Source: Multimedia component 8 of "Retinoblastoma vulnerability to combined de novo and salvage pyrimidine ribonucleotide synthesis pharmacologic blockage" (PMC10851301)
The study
The authors treat cultured human retinoblastoma cells with brequinar (BQ), an inhibitor of the pyrimidine synthesis enzyme DHODH, with dipyridamole (DP), a nucleoside uptake inhibitor, or with both, and follow the cells over time.

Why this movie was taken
It is the vehicle control, Y79 cells given DMSO only; a companion movie shows Y79 cells given 1 µM BQ plus 1 µM DP. Y79 is a non-adherent line grown in suspension, seeded here at 150,000 cells/mL (100 µL per well) in a 96-well plate the day before treatment. Single panel, phase contrast, IncuCyte S3, 20x objective; no fluorescence colour is visible in the supplied frames. Images were taken every 4 h for 6 days, the first 40 min after treatment. The printed clock runs from 0d 0h 0m to 6d 0h 0m. Scale bar 200 µm; field 0.88 x 0.65 mm. The black strip at right and the "clideo.com" mark are not part of the image.

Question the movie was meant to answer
What happens to the number, shape and arrangement of Y79 cells over six days with vehicle alone, as a baseline for the treated cells?

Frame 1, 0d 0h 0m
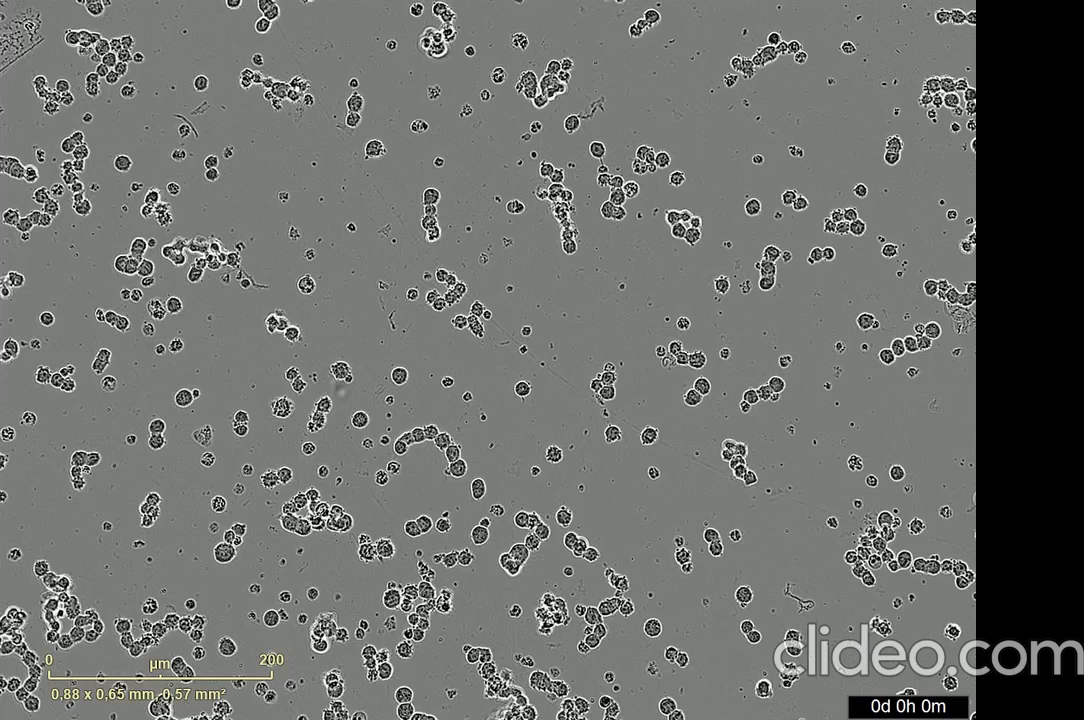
Y79 cells are human retinoblastoma cells that have lost functional RB1, so the brake that normally holds cells before S phase is missing and they keep dividing while nutrients last. They do not spread on plastic. They settle as spheres and hold on to one another, and in other cultures of this line they build chains and floating clusters. Each round of DNA replication needs pyrimidines, which cells can make through DHODH in the mitochondrial inner membrane or salvage by importing nucleosides. Brequinar blocks the first route and dipyridamole the second. With DMSO alone both should stay open, so this well shows what unhindered growth, crowding and ageing of the medium do by themselves.

Forty minutes after dosing, the population is sparse and loosely associated: single cells, pairs and short chains, including an arc of about eight cells, with a few compact clumps and much bare floor. Smooth, rounded cells roughly 12–15 µm wide look intact, and some of the tight pairs may be recent divisions, though adhesion would look the same. Many others are knobbly or small and shrunken, amid fragments, probably blebbing or dying cells carried over from handling and plating. Vehicle has had little time to cause this, so it is the starting mixture.

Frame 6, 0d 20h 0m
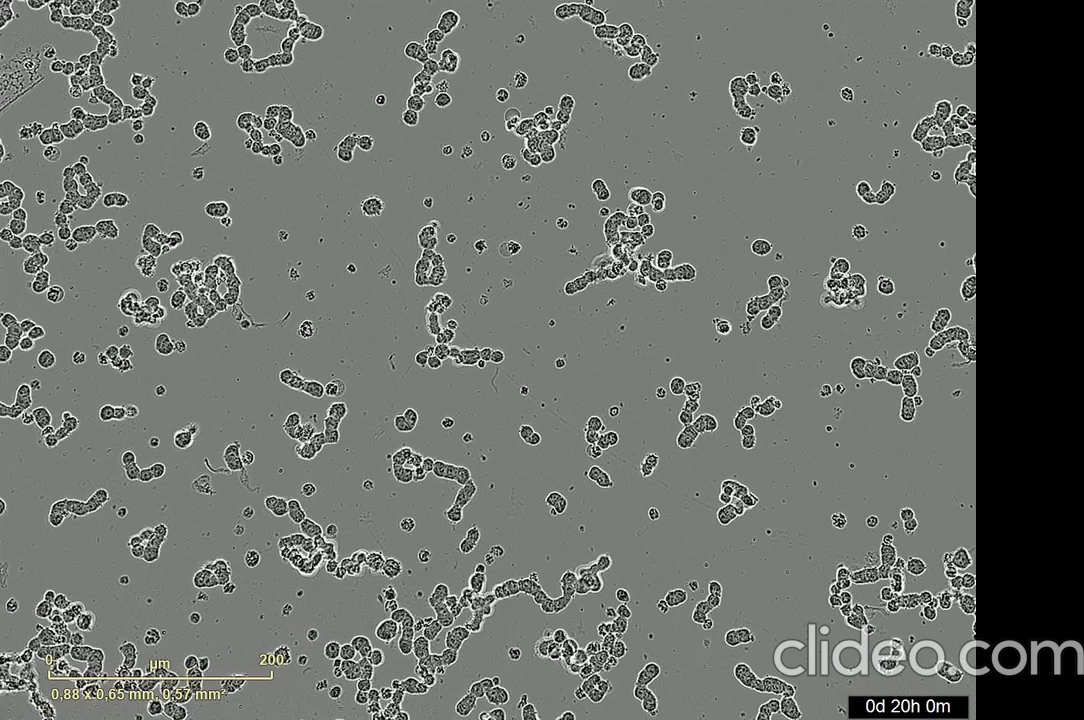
The Y79 cells are assembling into chains, both by sticking to one another and by dividing. Neighbouring groups begin linking within 4–8 h, and by 16–20 h they form long branched strings and an open ring, leaving fewer loners. Without spreading, cells are probably brought together by drift and jostling, then held by cadherin-type adhesion. Contacts tighten too: the arc of separate beads persists but becomes a smoother cord as cells flatten against each other, as expected when adhesion outcompetes cortical tension.

Division shows where no neighbour was close enough to join: one round cell about 15 µm wide, more than 20 µm from any other, is a doublet in the same place by 4 h, and a second lone cell does the same by 16 h. The daughters stay attached, so division itself starts chains. Covered floor rises by about a third, more than linking alone should give, as expected with open pyrimidine supply, although inside chains 4 h sampling cannot separate mitosis from joining. Many remaining loners are small and knobbly, so intact cells probably join more readily. Some knobbly pairs and chains turn smooth within 4 h, so my earlier "probably dying" was too broad. A pale swollen sphere at one chain's end is probably a dying cell or large bleb.

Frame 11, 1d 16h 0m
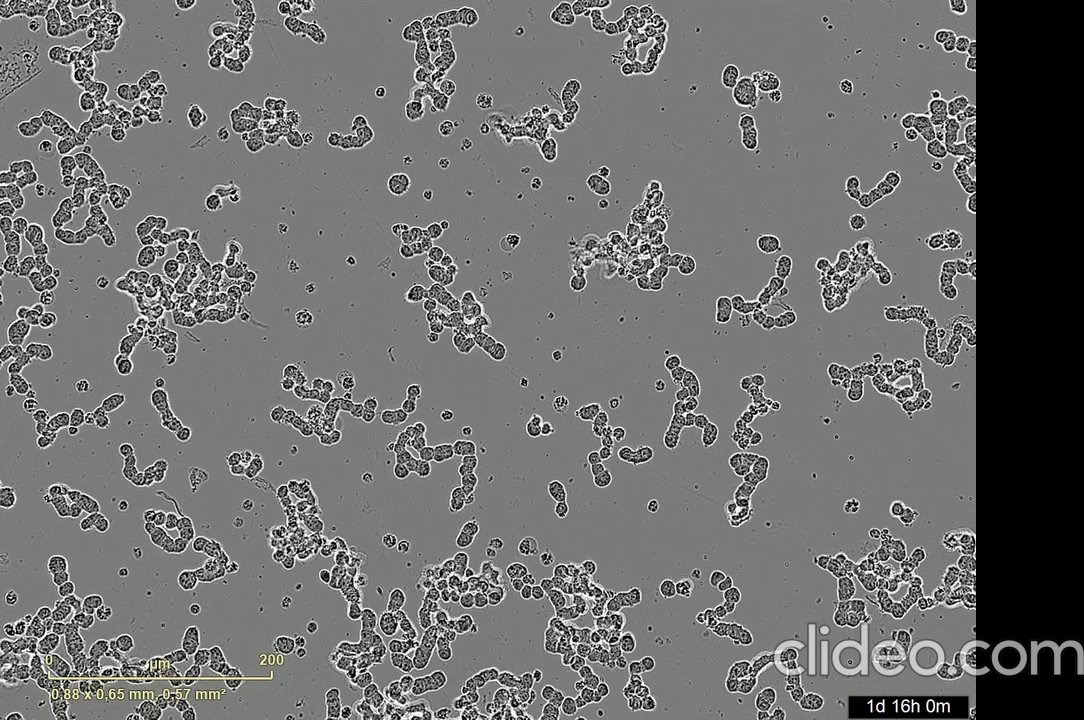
The Y79 cells are moving from strings to networks and thick clumps, as adhesion joins whole chains while division supplies more cells. Two neighbouring small groups link and curl into a ring with a tail, and a nearby chain joins the large network below it. Joining is reversible: two central chains touch, part and reconnect within hours, and the earlier open ring folds up. Young contacts therefore seem weak enough for drift or cell pulling to remodel them. Some clumps now overlap in depth, an early step toward spheroids.

Proliferation is now plain in cells that stay apart. The doublet that came from one lone cell at 4 h becomes a row of four by 1d 4h, about a day for one round, and the daughters remain joined end to end as a short chain. A separate small chain toward the upper right nearly doubles its area in 20 h. Across the field, covered floor grows by rather more than a third, even though stacked cells hide one another. Several lone knobbly cells barely change over 20 h, suggesting a stalled or slowly dying minority rather than recovery. Pale swollen spheres and fragments gather on a few clumps, probably blebs or dying cells, so some loss occurs even with vehicle.

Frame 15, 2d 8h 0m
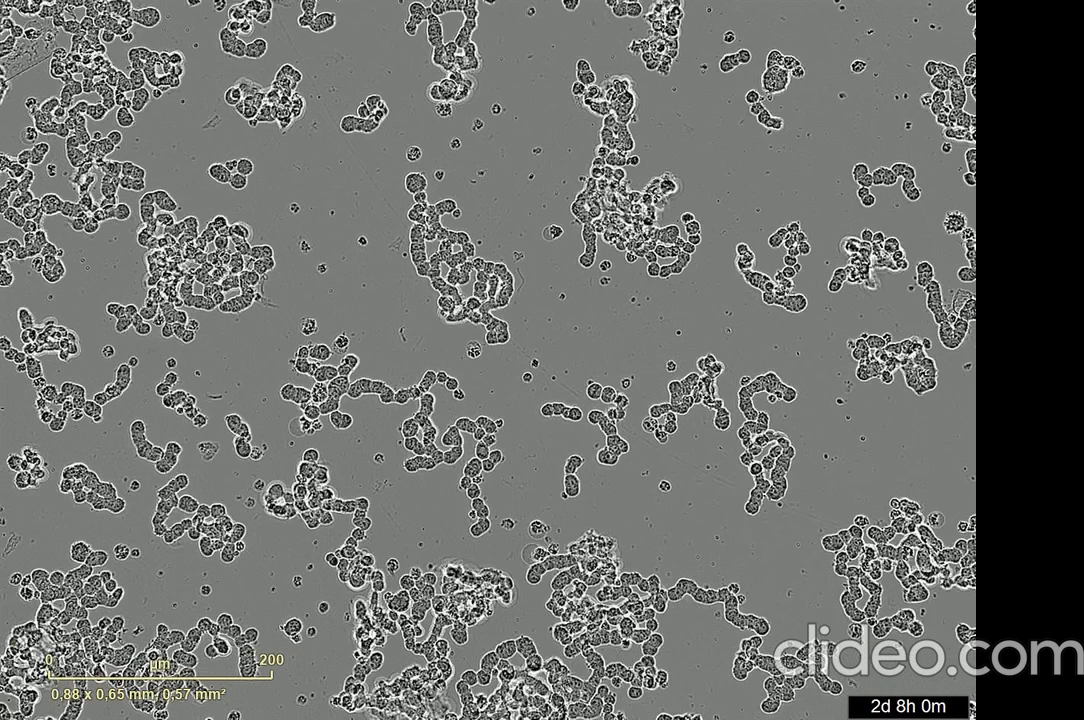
Adhesion is now consolidating the Y79 network, as separate groups become branches and open chains fold into lattices. One arm of a star-shaped group approaches a short neighbouring chain, touches it by about 2d 4h and by 2d 8h reaches the looped chain below. Two larger groups near the top join through a thick column within the last 4 h, too fast for growth alone, so drift or pulling probably closed the gap. The ring with a tail also takes in its neighbour.

Rounding up is not yet permanent: one clump balls up out of focus at 2d 4h, then opens again 4 h later, so its cells probably still slide and swap contacts rather than being locked into a spheroid.

Merging makes the groups bigger, but cell number is rising underneath: covered floor grows by about a sixth in 16 h, and a lone oval pair on the right becomes three cells by 2d 0h, one daughter having divided before the other. Growth is uneven, since one V-shaped chain that stays isolated gains few, if any, cells. Knobbly cells persist, one inside the star group, so adhesion does not exclude or necessarily rescue them.

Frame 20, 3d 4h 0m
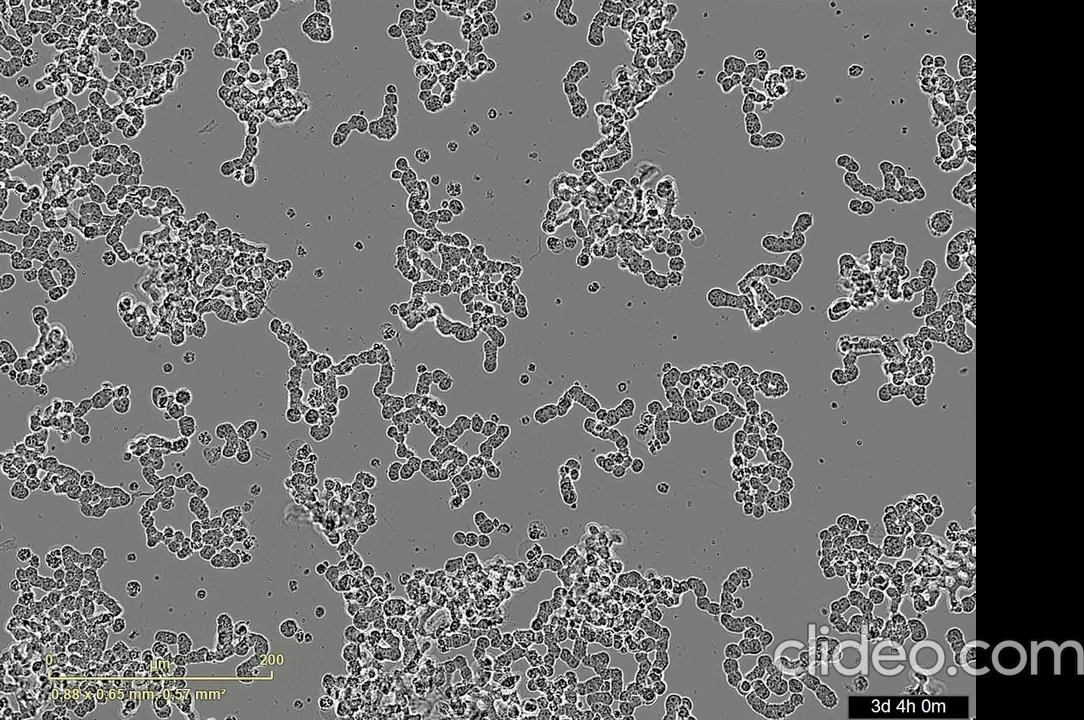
Division now clearly enlarges Y79 groups alongside merging. The free lattice in the centre of the field, built from the two chains that reconnected on day 1, touches no large neighbour throughout, yet its area grows about 1.5-fold in 20 h and its openings crowd with smaller cells, as expected if cells divide in place and daughters stay attached. Folding could rearrange its cells but should not enlarge it this much. Across the field, covered floor rises by about 30% in the same time.

Elsewhere adhesion keeps joining whole groups. The round clump and the lattice beside it are bridged by about 2d 16h, and the link thickens as the clump's gaps fill and cells overlap, partly hiding the added number. The star-shaped group and looped chain now form one broad central lattice beside the bottom mass, although its tail of a few cells breaks off at about 2d 16h, and the two lower masses fuse. A small cluster stretches into a string and joins the clump above it by 3d 0h.

Several knobbly loners hardly move or multiply, probably arrested and stuck to the floor. Their stillness argues against bulk flow alone driving the mergers.

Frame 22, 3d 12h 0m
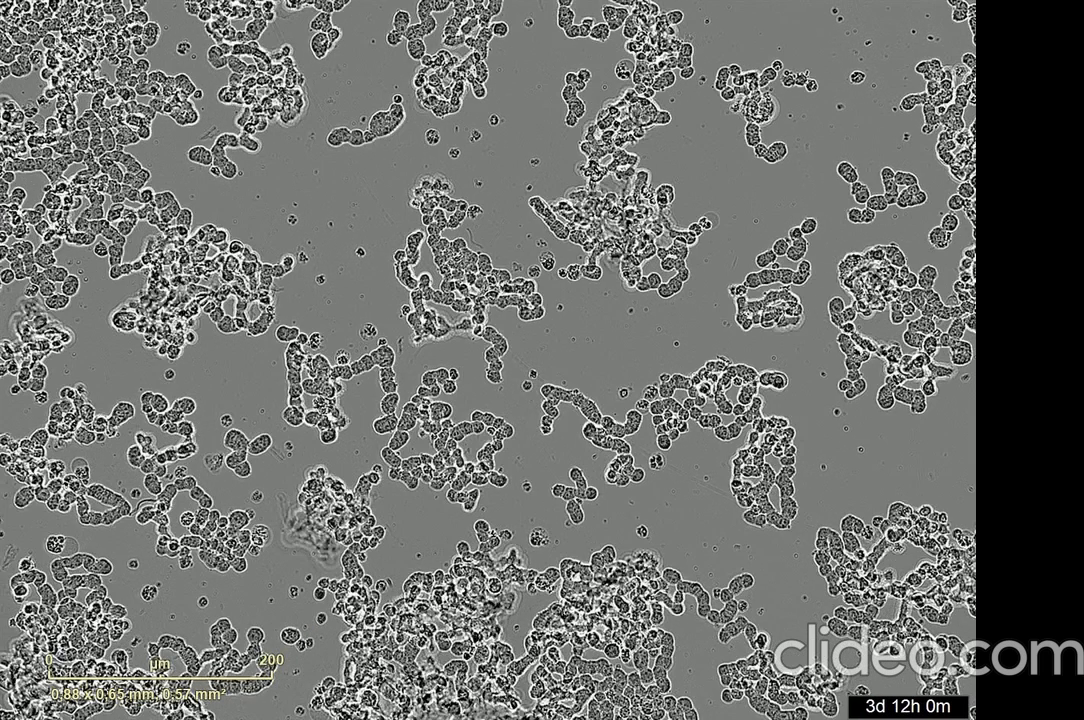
The Y79 aggregates are mainly remodelling now: cells keep their neighbours while swapping some contacts, so groups fold, tighten and reopen. Two nearby chains on the right fold into a ladder-like block by 3d 12h, and the clump below links with its neighbour around an open centre. Meanwhile, established masses open windows at the left-hand clump's edge and near the lower right, showing that packing is not one-way. Cell pulling on flexible junctions, helped by drift, probably does this.

An isolated rod of a few cells becomes T-shaped at 3d 8h and four-armed by 3d 12h, suggesting division as well as rearrangement. A nearby X-shaped group instead becomes three plump lobes, a reminder that shape alone does not count cells.

Part of one clump above the bottom mass spreads out of focus, probably as cells pile upward or hang loosely. Knobbly loners persist, with no obvious wave of death.

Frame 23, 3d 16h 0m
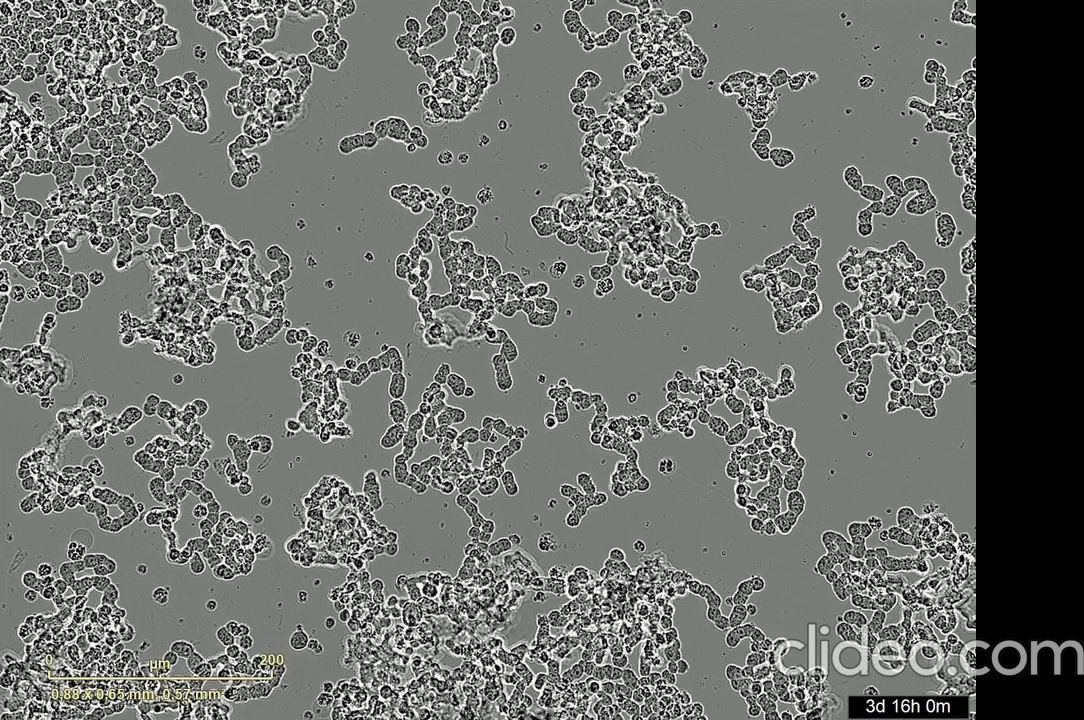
The Y79 aggregates keep folding and reconnecting, and cells that lift off the floor can come back down. The clump above the bottom mass loses its blurred skirt and lies as a broader, mostly in-focus sheet. That favours the loosely hanging cells I suggested over a settled upward pile. Meanwhile, the clump at the left edge rounds up with a new blurred fringe, and the two groups below it stay tied by a hazy strand, probably cells suspended above the floor.

Adhesion still wins locally: the zigzag chain folds its lower half into a compact knot while its upper end meets the neighbouring arm, and the ladder-like block closes into a tailed loop. The central lattice, which had already taken in the star-shaped group, gains a short chain down to the bottom mass, so growth and merging can no longer be told apart there. The free lattice nearer the top-middle clump stays unattached and still shows growth without merging.

A knobbly cell keeps its large pale bleb, probably a slow death, while the rest show no wave of loss.

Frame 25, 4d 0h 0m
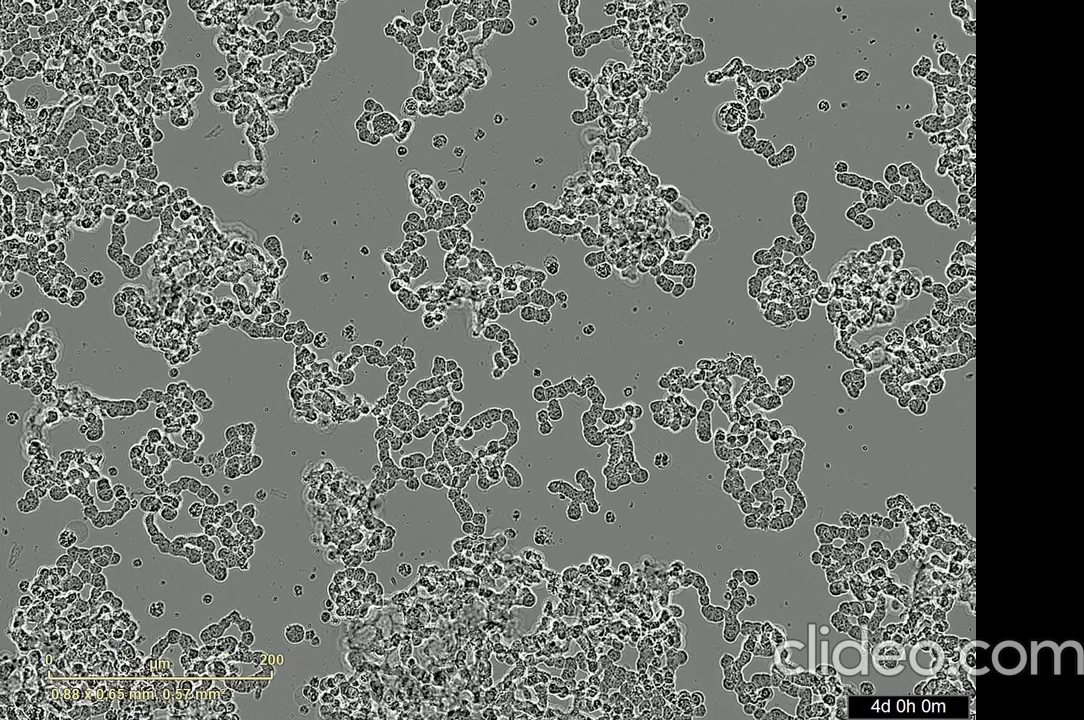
The Y79 groups are now joining end to end into one continuous network, because cells at the tips of flexible arms stick wherever they meet. The left-hand clump sends a short chain to the neighbouring star-shaped group by 4d 0h, and that group, until now tied to the central lattice by one arm, gains a second, closer contact with it, so cells now connect the upper-left mass to the bottom one. The tailed loop on the right meets the adjacent clump by 3d 20h and stays attached.

Height is growing too. The round clump above the bottom mass, long tethered to it by a chain, packs down onto it and becomes blurred and crowded, while the mass's own centre drifts out of focus, probably as cells stack. Since an earlier blurred skirt flattened again, this may not last. Stacking also makes covered area, now half the floor, undercount any division.

An isolated short rod curls into a compact ring, so cells can fold without neighbours. The small four-armed group adds few obvious cells in 8 h. In a small upper-right group, a cell that was already outsized on day 1 is now a granular sphere with a pale rim, probably failing, but loss stays scattered.

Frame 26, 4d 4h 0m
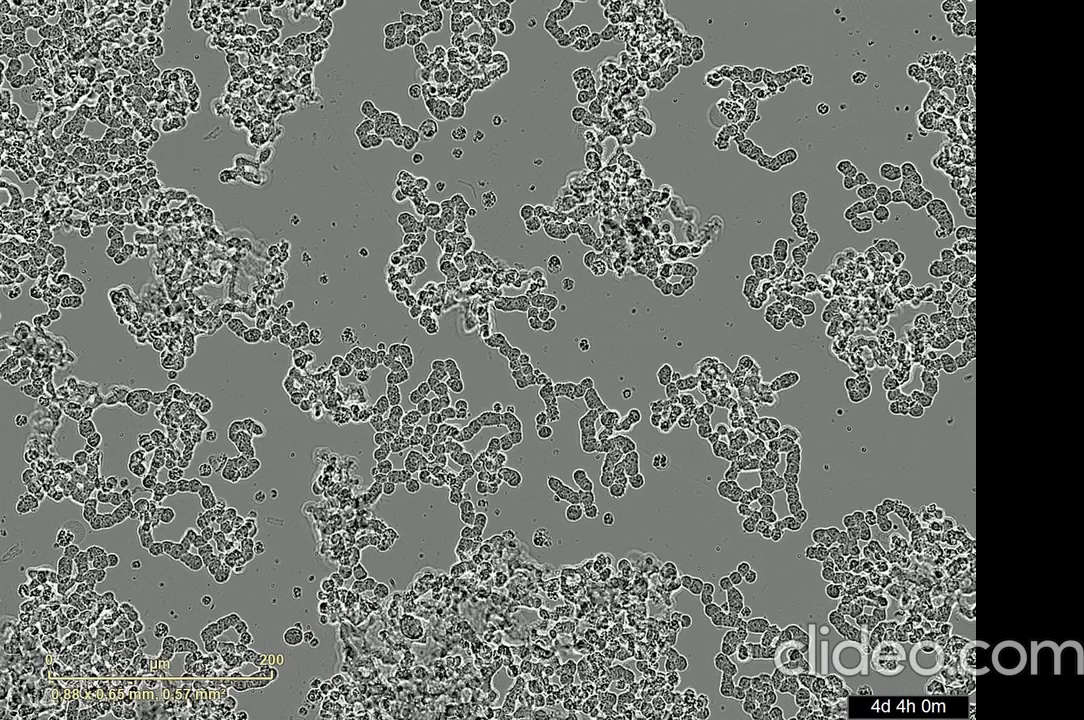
The Y79 cells extend the network further as flexible arms swing across open floor and stick on contact. The free lattice, now a star-shaped arch with a tail, loses its isolation: the tail straightens and meets the zigzag chain below it, and the left-edge clump gains a link to the upper-left mass. Such reach within 4 h is better explained by chains unfolding or drifting than by division.

Tight packing remains reversible. The small ring below the top-middle clump opens into a lobed row, and the rounded knot of the tailed loop on the right splays into short fingers while staying attached to its neighbour. The clump above the bottom mass narrows, but the left-hand clump develops a larger blurred patch, probably cells lifting or hanging off the floor, so height is still fluctuating rather than settling into spheroids.

In the upper-right group, the outsized cell remains as a dense, knobbly body against the stem but now pushes out a smooth pale sphere nearly its own size. That looks like a giant bleb from a failing cell, while its neighbours stay joined and look intact.

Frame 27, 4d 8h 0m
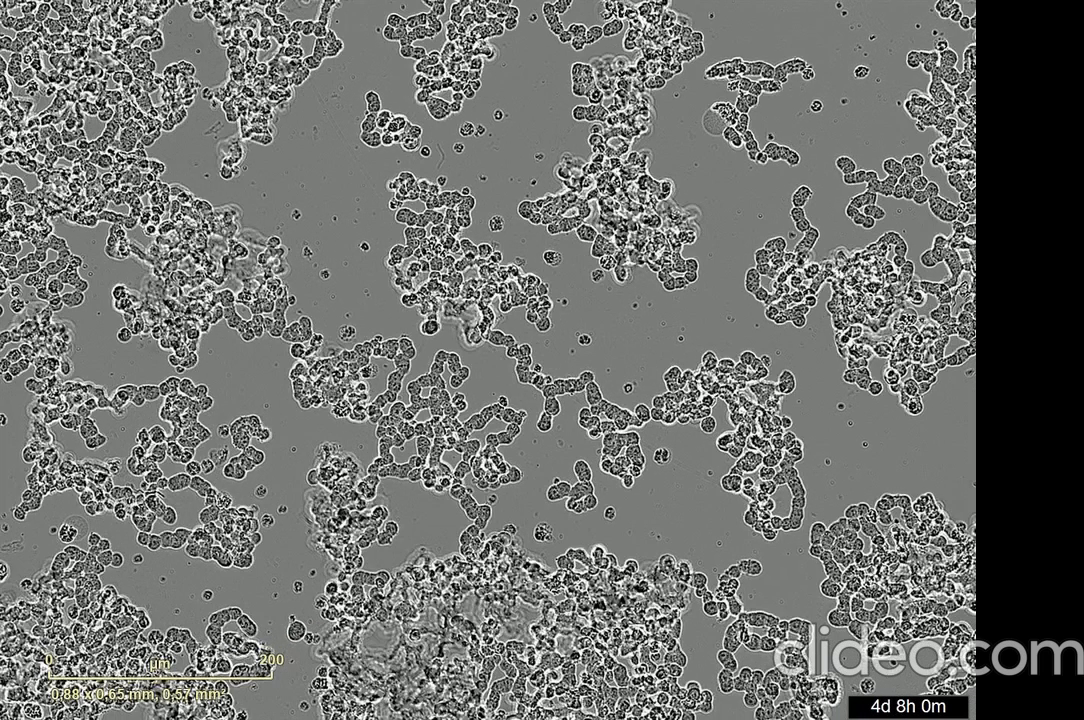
Adhesion and folding now extend the Y79 network toward the right. The free tip of the zigzag chain meets the windowed group beside it, whose ladder-like openings largely close, leaving a loop at its lower end. The zigzag's hanging knot curls into a ring, and on the right the splayed fingers of the tailed loop draw back around an opening. Cells probably pull on flexible contacts here, and such rapid reshaping cannot be read as division.

That pulling gains some support at the left-hand clump: a straight strand narrower than a cell joins it to a neighbouring chain, as if a contact were stretched. Focus could exaggerate its thinness.

The bottom mass is blurred over a wider area, consistent with cells stacking or lifting, while the left-hand clump still has hazy patches.

In the upper-right group, the pale sphere keeps a distinct edge and still sits against the granular cell body, as expected of a large membrane bleb that has not yet burst.

